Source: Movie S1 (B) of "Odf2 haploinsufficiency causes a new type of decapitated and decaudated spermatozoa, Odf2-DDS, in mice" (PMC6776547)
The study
The authors made mice with exons 6 and 7 of one copy of the Odf2 gene deleted. Odf2 is a cytoskeletal protein of the outer dense fibres of the sperm tail. They compare the structure and movement of sperm from heterozygous (Odf2+/-) and wild-type (Odf2+/+) males.

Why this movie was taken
It is the wild-type (Odf2+/+) control, at the higher of two magnifications (x40 objective; a companion movie uses x20), for comparison with Odf2+/- sperm. Live sperm in a drop of culture medium are filmed by transmitted light on a Leica DMi8 with a colour camera; no fluorescent marker is described, so colours report no protein. Single panel. The curved boundary is probably the edge of the medium drop, which the supplement mentions, but it is not labelled. Recording is stated as 30 frames per second for 15 s; this file has 158 frames, so its exact time span is unsure. No clock or scale bar is visible.

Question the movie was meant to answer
How do wild-type sperm move in the drop, and how are they distributed relative to its edge?

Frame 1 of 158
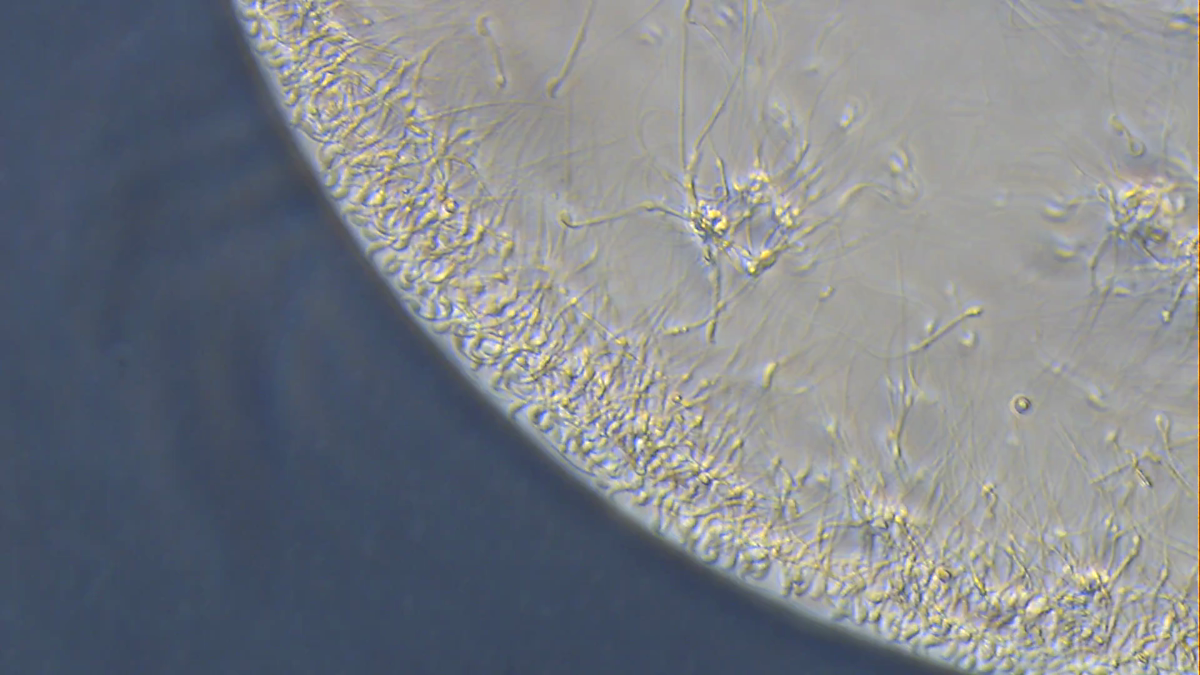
These are wild-type mouse sperm, each a hooked head driven by a long flagellum. In the tail, dynein motors slide the microtubule doublets of the axoneme against each other, and regulated sliding becomes a travelling bend that pushes the cell forward. Mitochondria wrap the midpiece, while outer dense fibres, which contain ODF2, run alongside the doublets; in mammalian sperm they are thought to stiffen the tail and protect it from shear (PMC5824370). This control shows how sperm with two intact Odf2 copies swim and spread, for comparison with heterozygotes.

The sperm are very unevenly distributed. They crowd into a band many cells deep along the probable edge of the drop, packed most tightly at the rim. There, curved, hook-like forms of about head size lie right against the edge, probably heads, while on the band's inner side many fine tails extend toward the interior. This is expected if the cells swam outward and were stopped head-first, though flow in the drop or how it was loaded could also contribute. The interior holds scattered single sperm, some with a nearly straight midpiece, and clumps. At least two straight members of the central clump end outward in a hooked or thickened tip, probably the head, so crossed tails as well as joined heads may hold it together. One still frame cannot show which tails are beating.

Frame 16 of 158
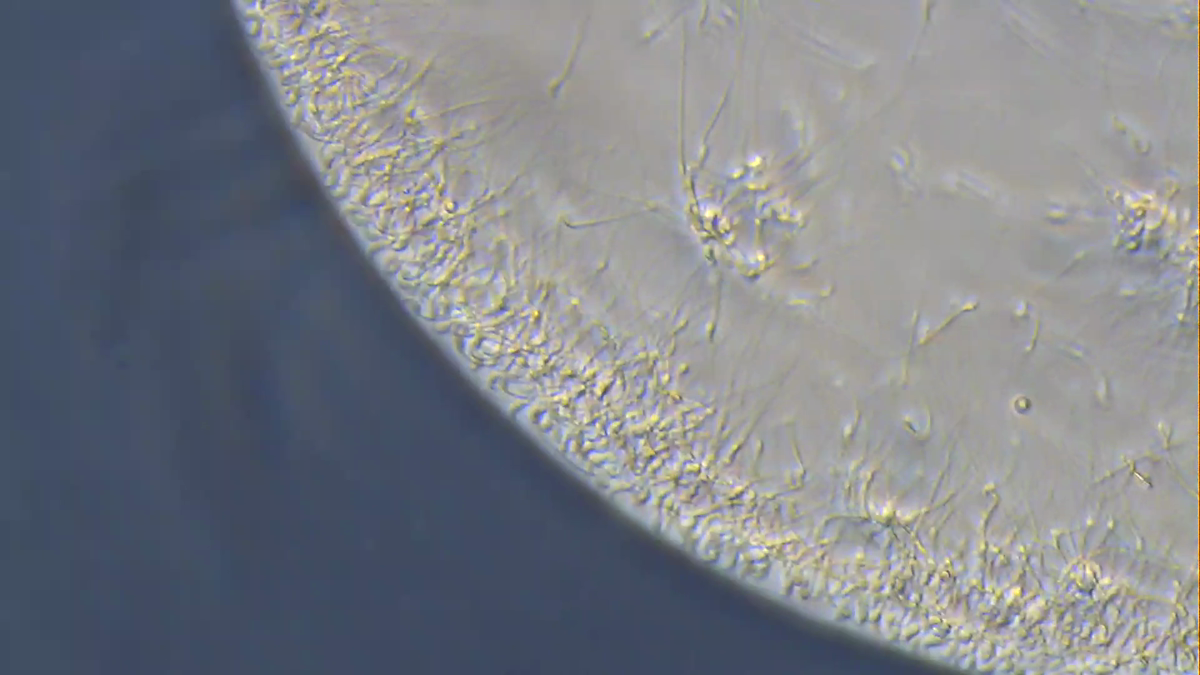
Many of these sperm are alive and beating, alongside others that are not moving. In the interior, single cells change tail shape from one moment to the next, and near the inner side of the band one now has its front part bent into a tight curve. Such fast reshaping is what dynein-driven sliding in the axoneme would produce. Among them, one sperm stays in place with a straight midpiece and a fine curved tail trailing from its near end toward the band; it is probably immotile and stuck. Beating cells are already at it: a bright-ended shaft hangs from its far, head-like end for about the first ten frames, and another repeatedly reaches its near end. A small round particle nearby stays put, which argues against strong flow, unless it too is stuck.

The central clump does not travel. Its bright core holds position and a few long tails keep their course, while other tails shift or blur, so beating continues without net progress, probably because joined cells push in opposing directions.

The band behaves differently by depth. Its inner side keeps rearranging as tails beat, whereas the outermost layer, against the edge, hardly changes. The outer cells are probably wedged or stuck, and the band's outline holds.

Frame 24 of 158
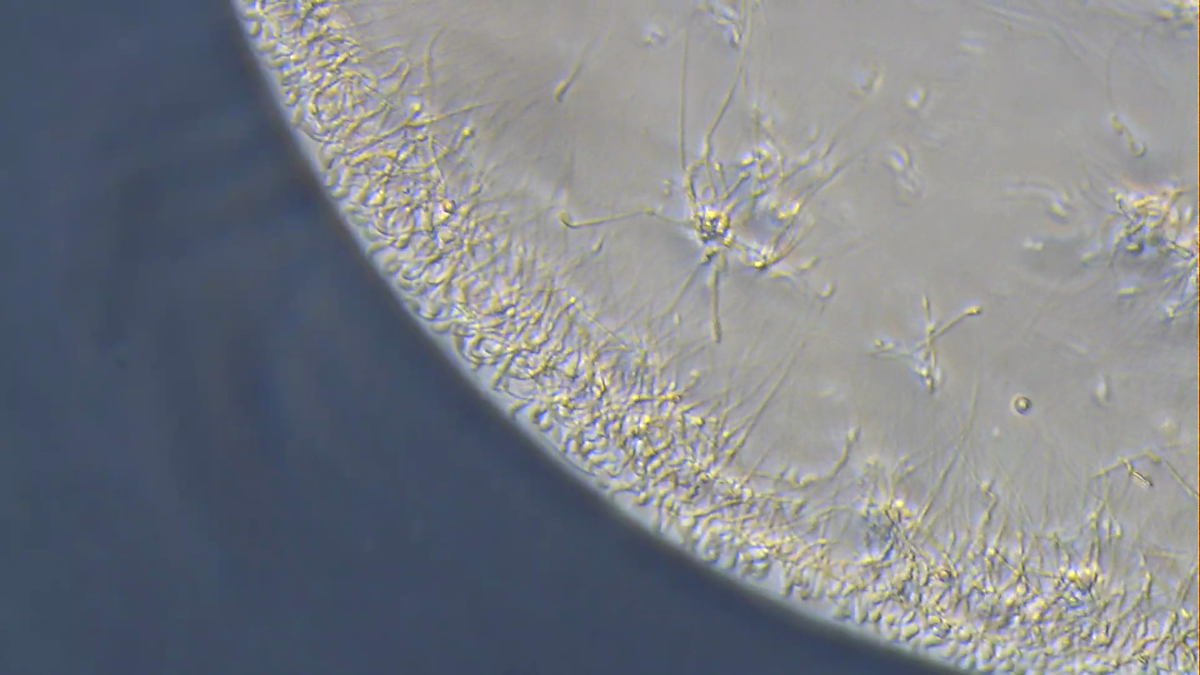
More motile sperm are now crowding onto the immotile one near the inner side of the band, which already had beating cells at it. Its straight midpiece barely moves, while beating cells shift around its near end frame by frame and now lie crossed over it as a small star. The sperm that was tightly curled below it uncurls almost at once and may be one of these, though its path is not certain. A stuck cell could act as an obstacle that holds swimmers, perhaps by adhesion or tangling, and so could be how a clump grows. However, the sperm may only be overlapping at different depths, and some had been close by before this, so fresh arrival is not proven.

Another single sperm nearby disappears from view, having swum off or left focus, while the round particle stays put, so the motion still looks self-driven. The central clump again holds its core in place while its tails swing to new positions, and the band keeps its outline.

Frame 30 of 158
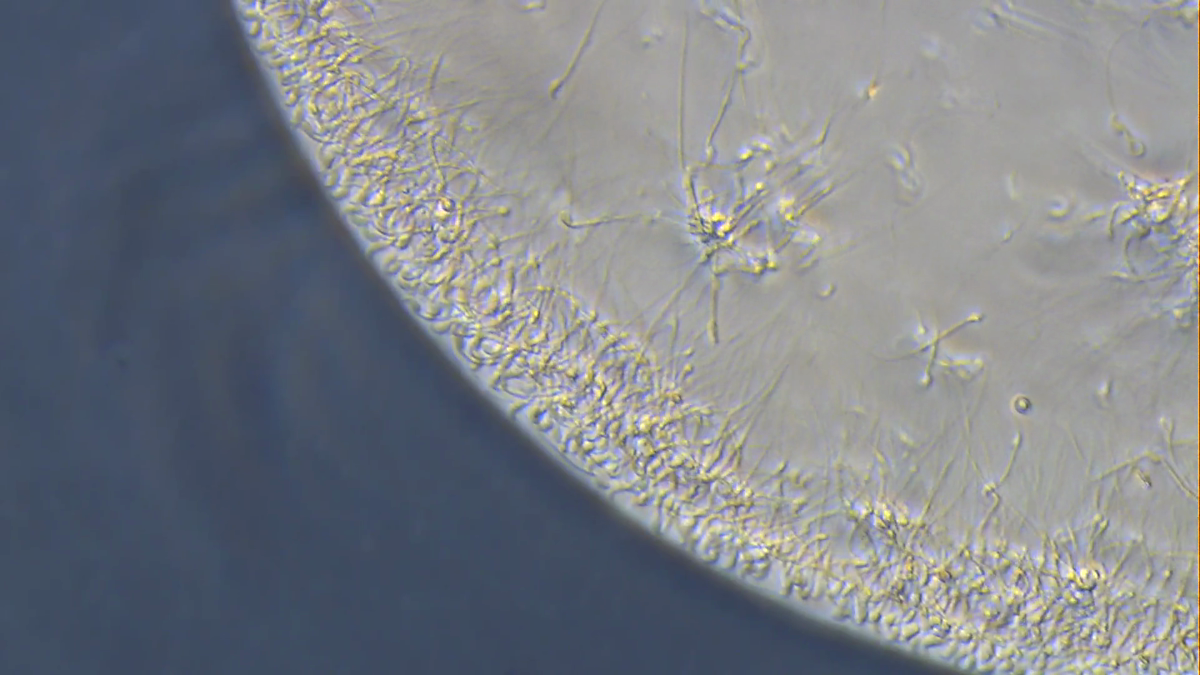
The sperm gathered at the immotile cell stay there through every frame of this interval, so tethering now looks likelier than chance overlap. Its straight midpiece keeps its place and angle, while at least two companions on its far end keep bending: one arches into a curve, another swings across the midpiece, and the star opens and closes without dispersing. Their axonemes evidently still work, so attachment, probably by the heads or by tangling, seems to be what stops them. What holds them is not visible.

A free sperm, by contrast, appears curved between this group and the neighbouring clump and is gone one frame later, by swimming off or leaving focus. Shapes jump so much between frames that beat frequency cannot be read reliably here.

At the band's inner side, a sperm's front part comes into view pointing toward the interior, then barely moves, so cells there do not all face the rim. The clumps again flex their tails without travelling.

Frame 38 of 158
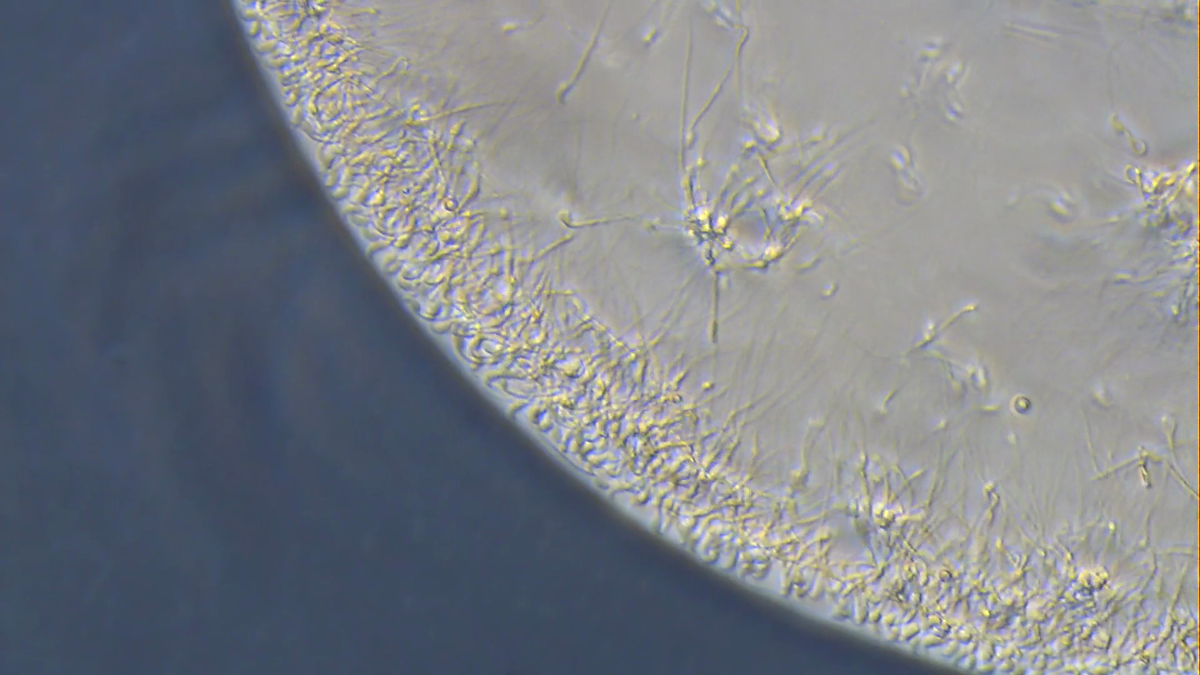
The immotile sperm shifts while its live companions bend hard against it, which suggests a mechanical link, though pushing and pulling cannot be told apart. Its straight midpiece lifts slightly at the head-like end in the last frame while the round particle nearby stays still, so drift of the medium is unlikely. Before that, its companions bend strongly: one curls and straightens, another arches away from the midpiece, and the star then loosens without the cells clearly leaving. The small bright ends point outward while the shafts cross in the middle. If those ends are heads, tangled or stuck tails fit better than the head attachment I suggested earlier.

At the band's inner side, one sperm keeps its bent base in place while its free part appears, vanishes and reappears, probably beating in and out of focus about a held point. The central clump flexes open a gap between its bright clusters, but its core and lowest straight midpiece stay put. The band's outline does not change.

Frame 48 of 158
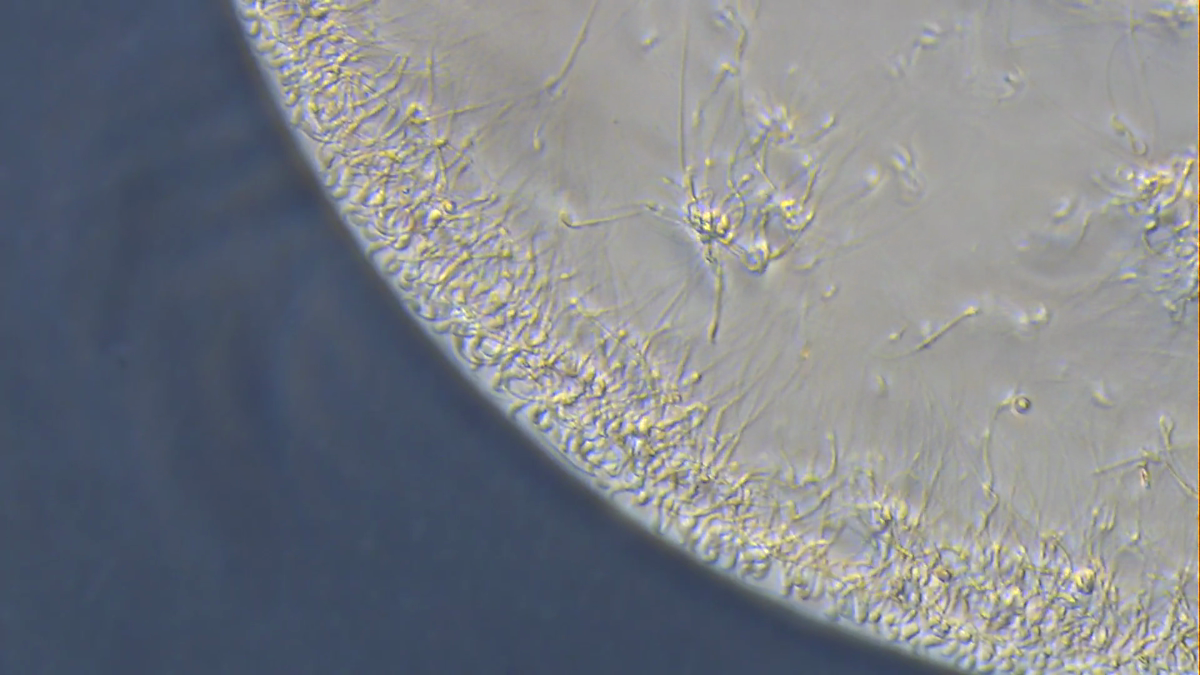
The group around the immotile sperm stays together, and the companion's movement looks like swinging on a tether. The companion's bright, blurred part first lies below the straight midpiece, then sweeps around to just beyond its far end, and is still beside that end in the last frame. Another sperm extends from the opposite end and is gone from view soon after. While both are extended, the straight midpiece tilts steeper, then settles back to its old angle. It is probably anchored but able to give under the force of working axonemes nearby.

A sperm from the inner side of the band now appears to touch the round particle, curving and straightening while the particle does not move. The particle is therefore probably stuck, so its stillness is weaker evidence against flow than I suggested earlier. A curved free sperm shows briefly near the particle, then disappears.

The central clump closes much of its gap by flexing, but its core and the band's outline hold.

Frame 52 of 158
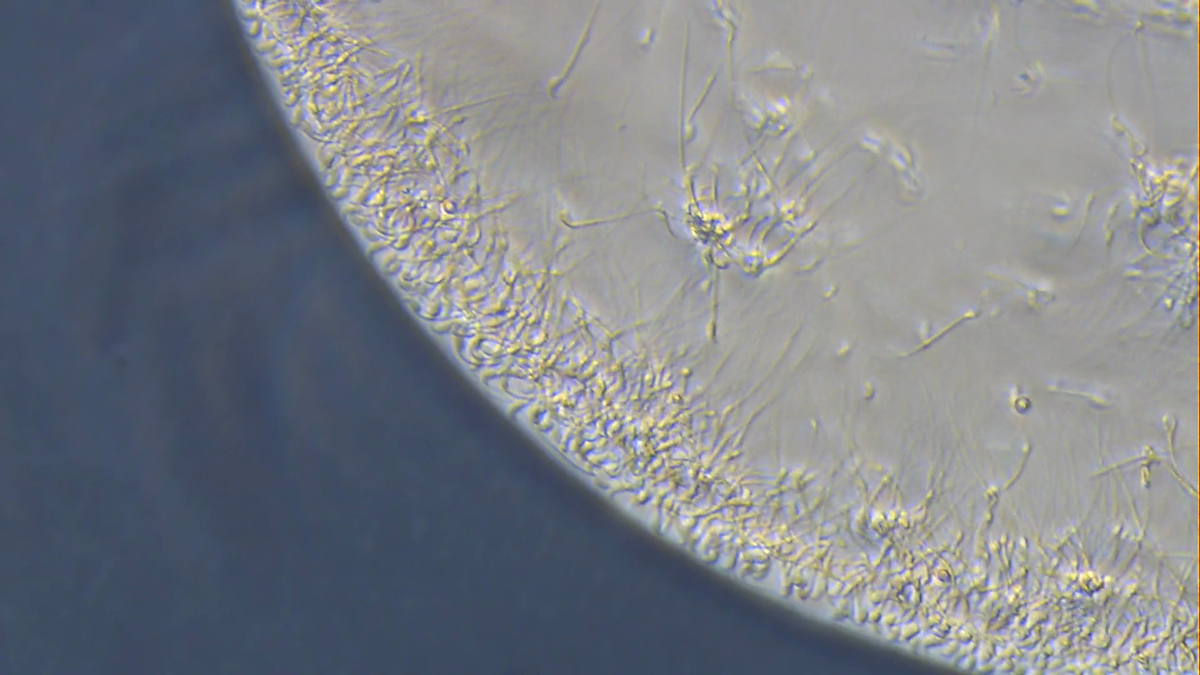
Many apparently free sperm in the interior now look like cells held at one end, whose axonemes still beat without carrying them away. Beyond the round particle, one sperm keeps a bright end in place while its shaft goes from curved to nearly straight. Below the straight midpiece, another bright end stays put while its shaft first reaches toward the band, then appears on the side of the midpiece. If these ends are heads, they are probably stuck to the glass, as mouse sperm often are. The curved sperm I called free near the particle may therefore have been tethered.

My reading of one sperm spanning band and particle also needs correcting: there are probably two. One keeps a short stub against the particle, while the other pivots at the band's inner side and swings its free part toward the interior.

The straight midpiece keeps its place and its partner beyond the far end, and the central clump's core and the band's outline hold.

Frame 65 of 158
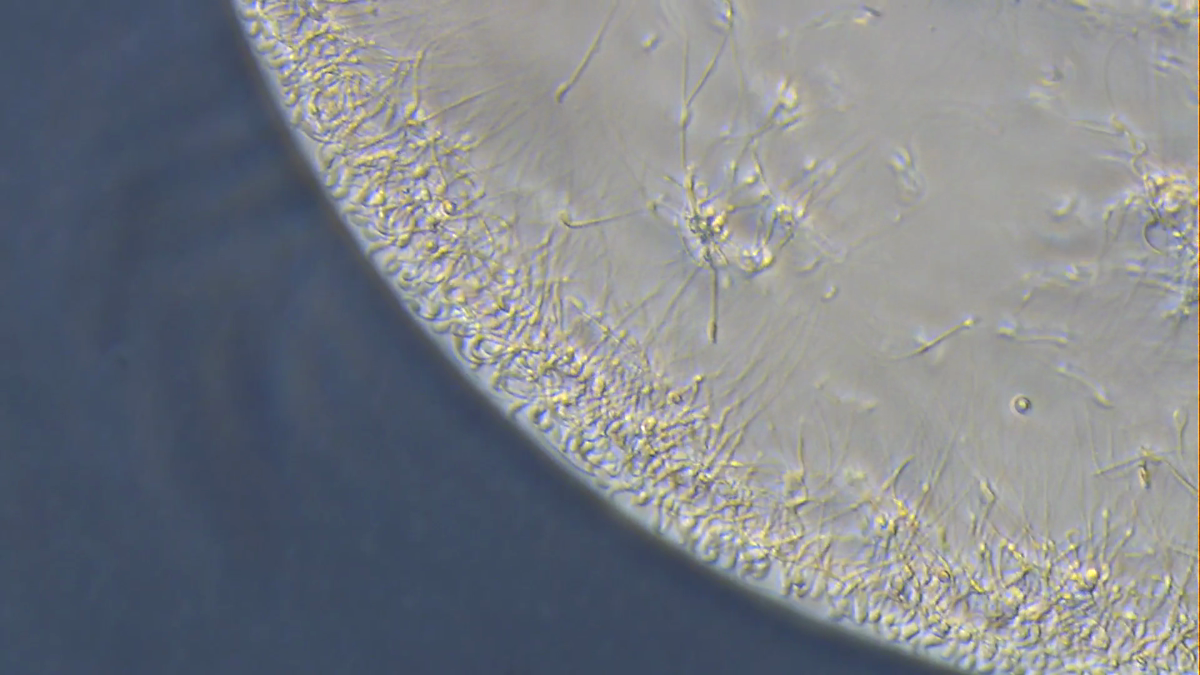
Two of the sperm I read as held at one end pass a longer test. Below the straight midpiece, one bright end stays nearly fixed while its shaft points toward the midpiece, then stands almost upright, curves and finally blurs out of focus. Beyond the round particle, another bright end also holds while its shaft bends and straightens. Their axonemes are still generating bends, but the force seems to swing the cells around an anchor, probably a stuck head.

The cell I described as a stub against the particle was not stuck there: it is gone from the particle early on. A bright end then appears progressively farther toward the interior, with a shaft trailing by the end. If it is the same cell, it moved under its own power, since the particle and the crossed, motionless sperm beside it stay put.

The central clump reopens its gap around a fixed core, and the band keeps its outline.

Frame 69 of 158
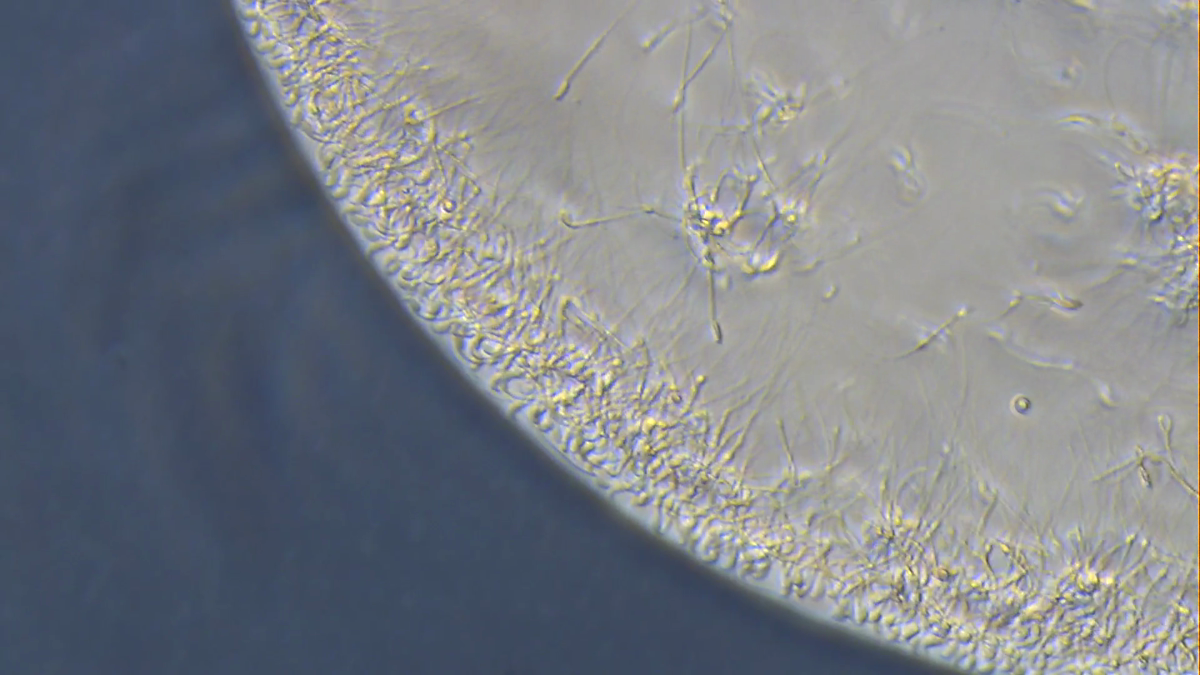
The companion beyond the immotile sperm's far end now shows its head clearly, on the side facing the right-hand clump. The head sharpens over two frames, then drifts only slightly while its midpiece comes into view and arches. By the end a chain of shaft leads from that head back toward the immotile sperm. The cell is therefore probably tethered at its tail end with its head outward, turning in and out of focus as its axoneme keeps bending.

By contrast, a curved cell between the band and the immotile sperm straightens, then is gone a frame later, having swum off or left focus. The immotile sperm shifts and tilts slightly as companions bend across it, while the round particle stays still, again suggesting a pliant link.

The cell that earlier left the particle keeps its bright end beside the immotile sperm's far end. Its shaft and that of the anchored cell beyond the particle are plainly separate at the start and only line up end to end in the last frame, so this is probably overlap of two cells.

At the band, one sperm's thicker midpiece leads into a fine tail reaching inward, supporting outward-facing heads for some cells. The clump's long tails flex around a fixed core.

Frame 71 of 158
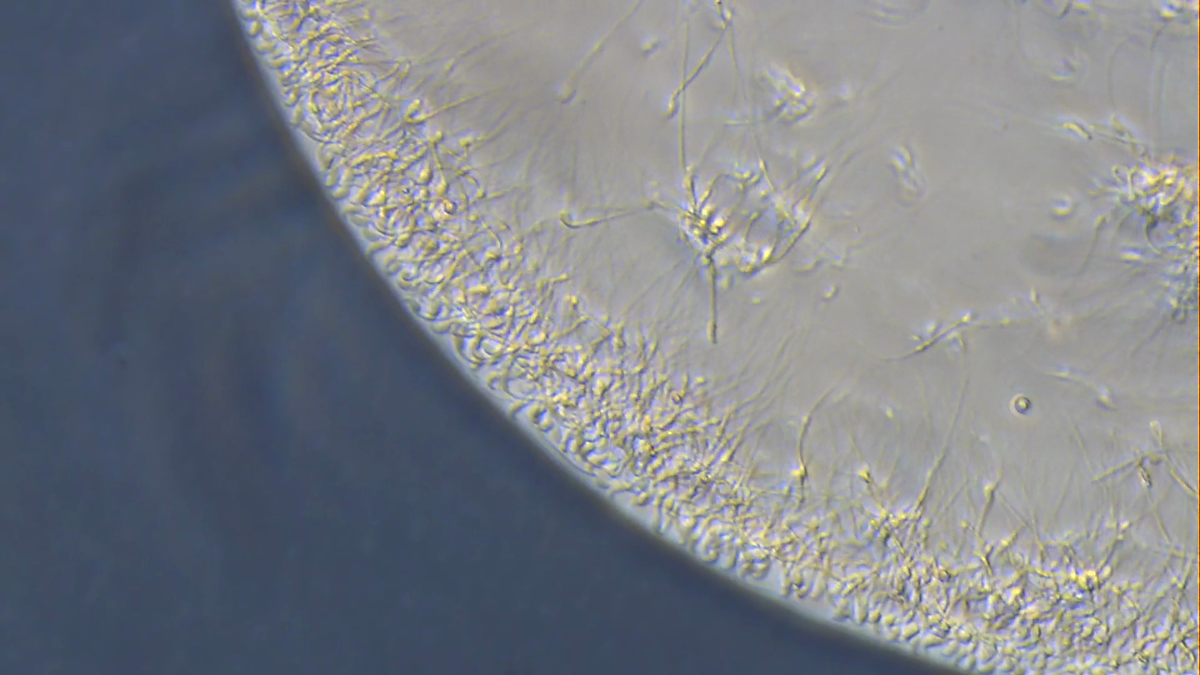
Some sperm in the rim band reach far enough into the interior to touch the cells held there. One now shows much of its length, with its thicker midpiece rooted in a bright knot at the band's inner side. Its thin tail runs almost straight to the immotile sperm, where only a faint thread was visible before. This again fits an outward-facing head, and part of what tugs on the immotile cell may therefore be the tails of band sperm.

The companion's head facing the right-hand clump blurs almost in place over two frames, so it probably tilted or left the focal plane without swimming away. Its shaft still leads toward the immotile sperm's far end, which fits a tail tether, though overlap is possible.

Beyond the particle, the anchored cell's shaft parts from its neighbour's while its bright end barely moves, keeping anchorage there plausible. The clump's core and the band's outline hold.

